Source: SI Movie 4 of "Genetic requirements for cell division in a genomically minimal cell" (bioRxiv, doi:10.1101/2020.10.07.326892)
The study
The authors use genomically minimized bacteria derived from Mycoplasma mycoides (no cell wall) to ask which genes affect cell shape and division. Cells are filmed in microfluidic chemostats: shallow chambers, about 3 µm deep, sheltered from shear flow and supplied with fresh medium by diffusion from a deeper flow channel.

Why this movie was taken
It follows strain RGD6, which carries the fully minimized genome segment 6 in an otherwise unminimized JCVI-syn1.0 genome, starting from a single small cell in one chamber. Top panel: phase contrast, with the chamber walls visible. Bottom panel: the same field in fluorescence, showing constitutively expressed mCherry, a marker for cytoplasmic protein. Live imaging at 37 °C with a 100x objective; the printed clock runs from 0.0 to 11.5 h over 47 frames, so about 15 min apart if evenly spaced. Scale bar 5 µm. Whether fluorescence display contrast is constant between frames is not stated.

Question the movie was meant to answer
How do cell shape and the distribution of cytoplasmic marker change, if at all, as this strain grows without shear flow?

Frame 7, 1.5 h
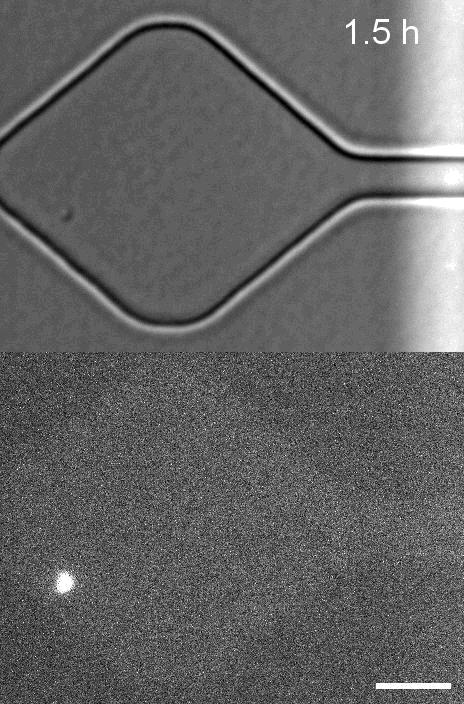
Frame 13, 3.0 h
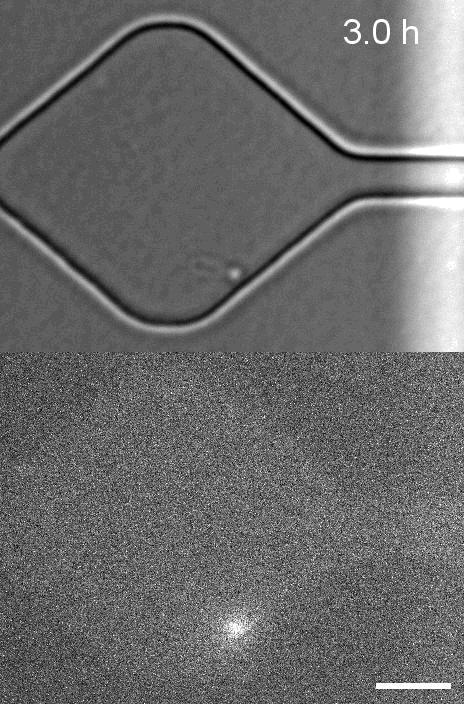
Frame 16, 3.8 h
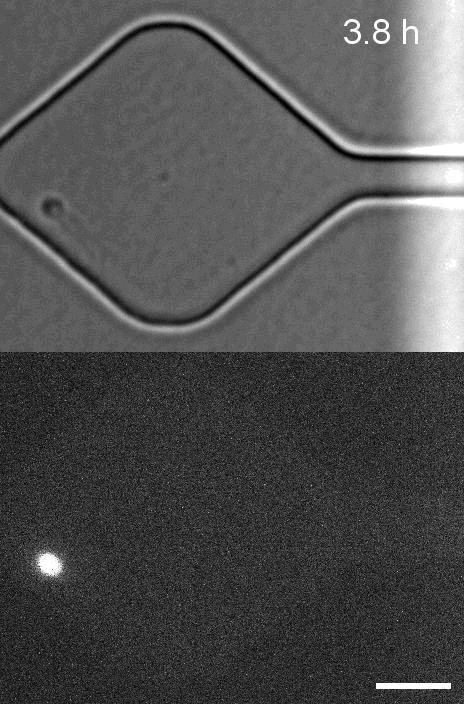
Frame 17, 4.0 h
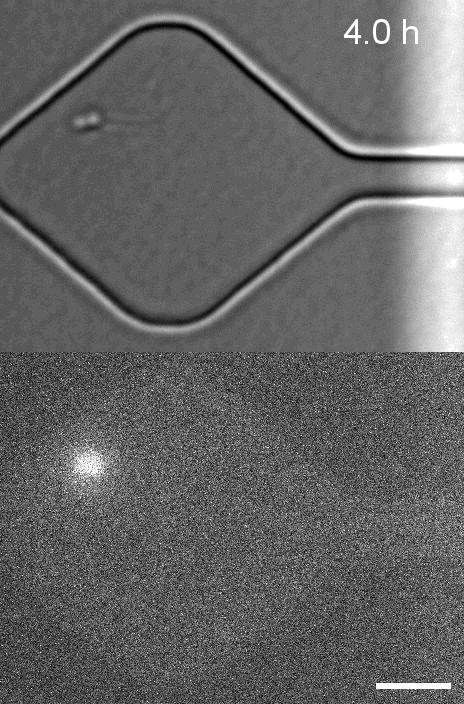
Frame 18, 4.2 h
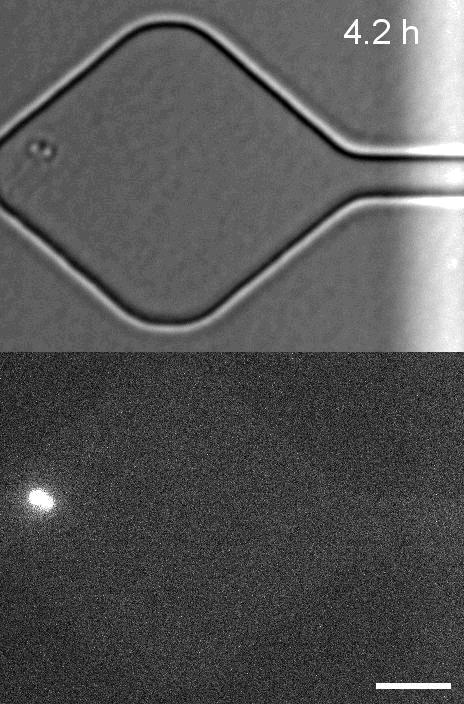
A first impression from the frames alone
A cytoplasm-free membrane compartment forms more than 2 h before the cytoplasm elongates. The frames show a pale closed outline moving with the freely diffusing cell from 2.5 h. It reaches about 4 µm long by 3.5-4.2 h with no detectable mCherry, while the cytoplasm stays a compact pool. Empty membrane is therefore the first visible abnormality, and filamentation comes later. Inference: lipid uptake or insertion outpaces protein and osmolyte accumulation, or part of the envelope separates from the cytoplasm. A cytoplasm-poor extension need not be sealed from the cell; mCherry may be kept out by a narrow neck or a diaphragm.

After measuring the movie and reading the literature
Empty membrane tube precedes filament growth
In the single founder cell followed here (1 of 1), a wall-less bacterium with part of its genome minimized carried a pale, tube-like pocket with little or no cytoplasmic marker 1.5 to 2.25 hours before its body stretched, earlier than the published figure marks such pockets.

RGD6 is a wall-less mycoplasma with one minimized genome segment. The authors say that a small founder became a filament and that vesicles without cytoplasmic marker then appeared at its ends. In the one founder that can be followed, the movie shows a pocket earlier than that. The decisive tests are missing: this tube was never stained for membrane, continuity with the cell was not probed, and no second lone founder was filmed.

What is seen. A pale outline is joined to the founder by eye in 8 of 8 frames from 2.5 to 4.2 h while the cell moves about the chamber. Its profile beats random placements in 6 of 6 frames tested, on axes chosen by eye. A blind search is weaker: 5 of 8 frames pass, 4 of 8 in the right direction, and 4 of 10 earlier frames pass as well. Detection therefore rests on the visible shape, and the onset time is uncertain. The tip lies about 2 um from the cell centre at 2.5 h and 4.0-4.7 um at 3.5-3.8 h.

The marker stays mostly in the body. Tube signal is within its detection limit in 5 of 7 frames; in two it is 5% and 2% of the cell peak, above the limit, which I attribute to cell glow without proof. 'Little' marker is safer than 'none'.

The body's fluorescence stays compact until 4.5 h and is elongated at 4.75 h, a lead of 2.25 h. Phase, however, shows a two-lobed body at 4.0 h, a lead of 1.5 h. The first reader's 'more than 2 h' thus depends on the criterion. The body was already enlarging.

By 4.5-4.8 h rounded outlines sit at both ends, and at 5.2 h one is round and one tubular. The tube is probably an early form of these vesicles, but the change is not seen. Other low-contrast vesicles of this strain bear membrane dye and one excluded dextran.

What is untested. Membrane added faster than protein-filled volume is plausible and already the authors' general view; it does not explain why protein stays out. Osmotic swelling of a bleb is a live rival, and an attached dead sister is less likely.

Figure 3A skips from 0 to 5.5 h, so the early phase is not shown there. SI Movie 5 gives one ambiguous parallel. The nearest papers opened, on L-forms, describe blebs and tubes from excess membrane. What is left as new is the earlier timing and order of a reported feature, in one cell.

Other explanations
1. Local osmotic swelling of a protein-free bleb away from a cohesive cytoplasm (a rival for cause, about 0.3). For: a large empty, dextran-excluding vesicle in Fig S2C. Against: nothing decisive; untested.
2. Lysed sister or ghost still attached (identity, about 0.1). For: would be empty from the start. Against: lengthening, and no mCherry-filled partner seen before f11, though f8 and f10 have ambiguous neighbours.
3. Cytoplasmic tube too dim or out of focus (about 0.05). For: f11 and f18 signal above limit. Against: no more than about 0.05 of cell peak measured.
4. Debris by chance (under 0.03). Against: attached in 8 of 8 frames by eye, while free particles do not follow the cell.
5. Phase halo or motion streak (under 0.03). Against: one-sided, with a rounded end in 5 of 8 frames, one of them weak.

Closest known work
Nearest: the source preprint (opened): same cell, same mCherry-free vesicles, same general idea of membrane dysregulation. Left as new: only their earlier onset and the order, in 1 founder.
PMC4244569, L-form principles (opened in passages): blebbing and tubulation from excess membrane, independent of FtsZ. Passages read do not describe an empty tube before the cytoplasm elongates.
PMC5123018, Listeria L-forms (opened in passages): excess membrane gives internal vesicles that look like medium; their external tubes carry cytoplasm, unlike here.
PMC7264237, protoplast vacuoles (abstract only): internal, not external.
PMC11549477, tuneable Mycoplasma/Syn3A lipidome (abstract only): lipid supply tunable; no early compartment in the abstract.
Searches cover open-access titles and abstracts only.

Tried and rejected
Median subtraction left wall residue; its sector-rms score was uninformative and is set aside. Blind all-angle search: 5 of 8 frames above p95, 4 of 8 in the tube's direction, and 4 of 10 earlier frames also above p95; reported as evidence against a clean detection. Absolute mCherry comparison rejected: background level varies from 36 to 102 and cells are clipped. mCherry values at f19-f20 discarded for too few controls; f14 not measured. f15, f16 and f22 rail separations discarded. Membrane-area budget not attempted: tilt and 15-min gaps. The fall from 4.7 to 3.7 um is not interpreted.

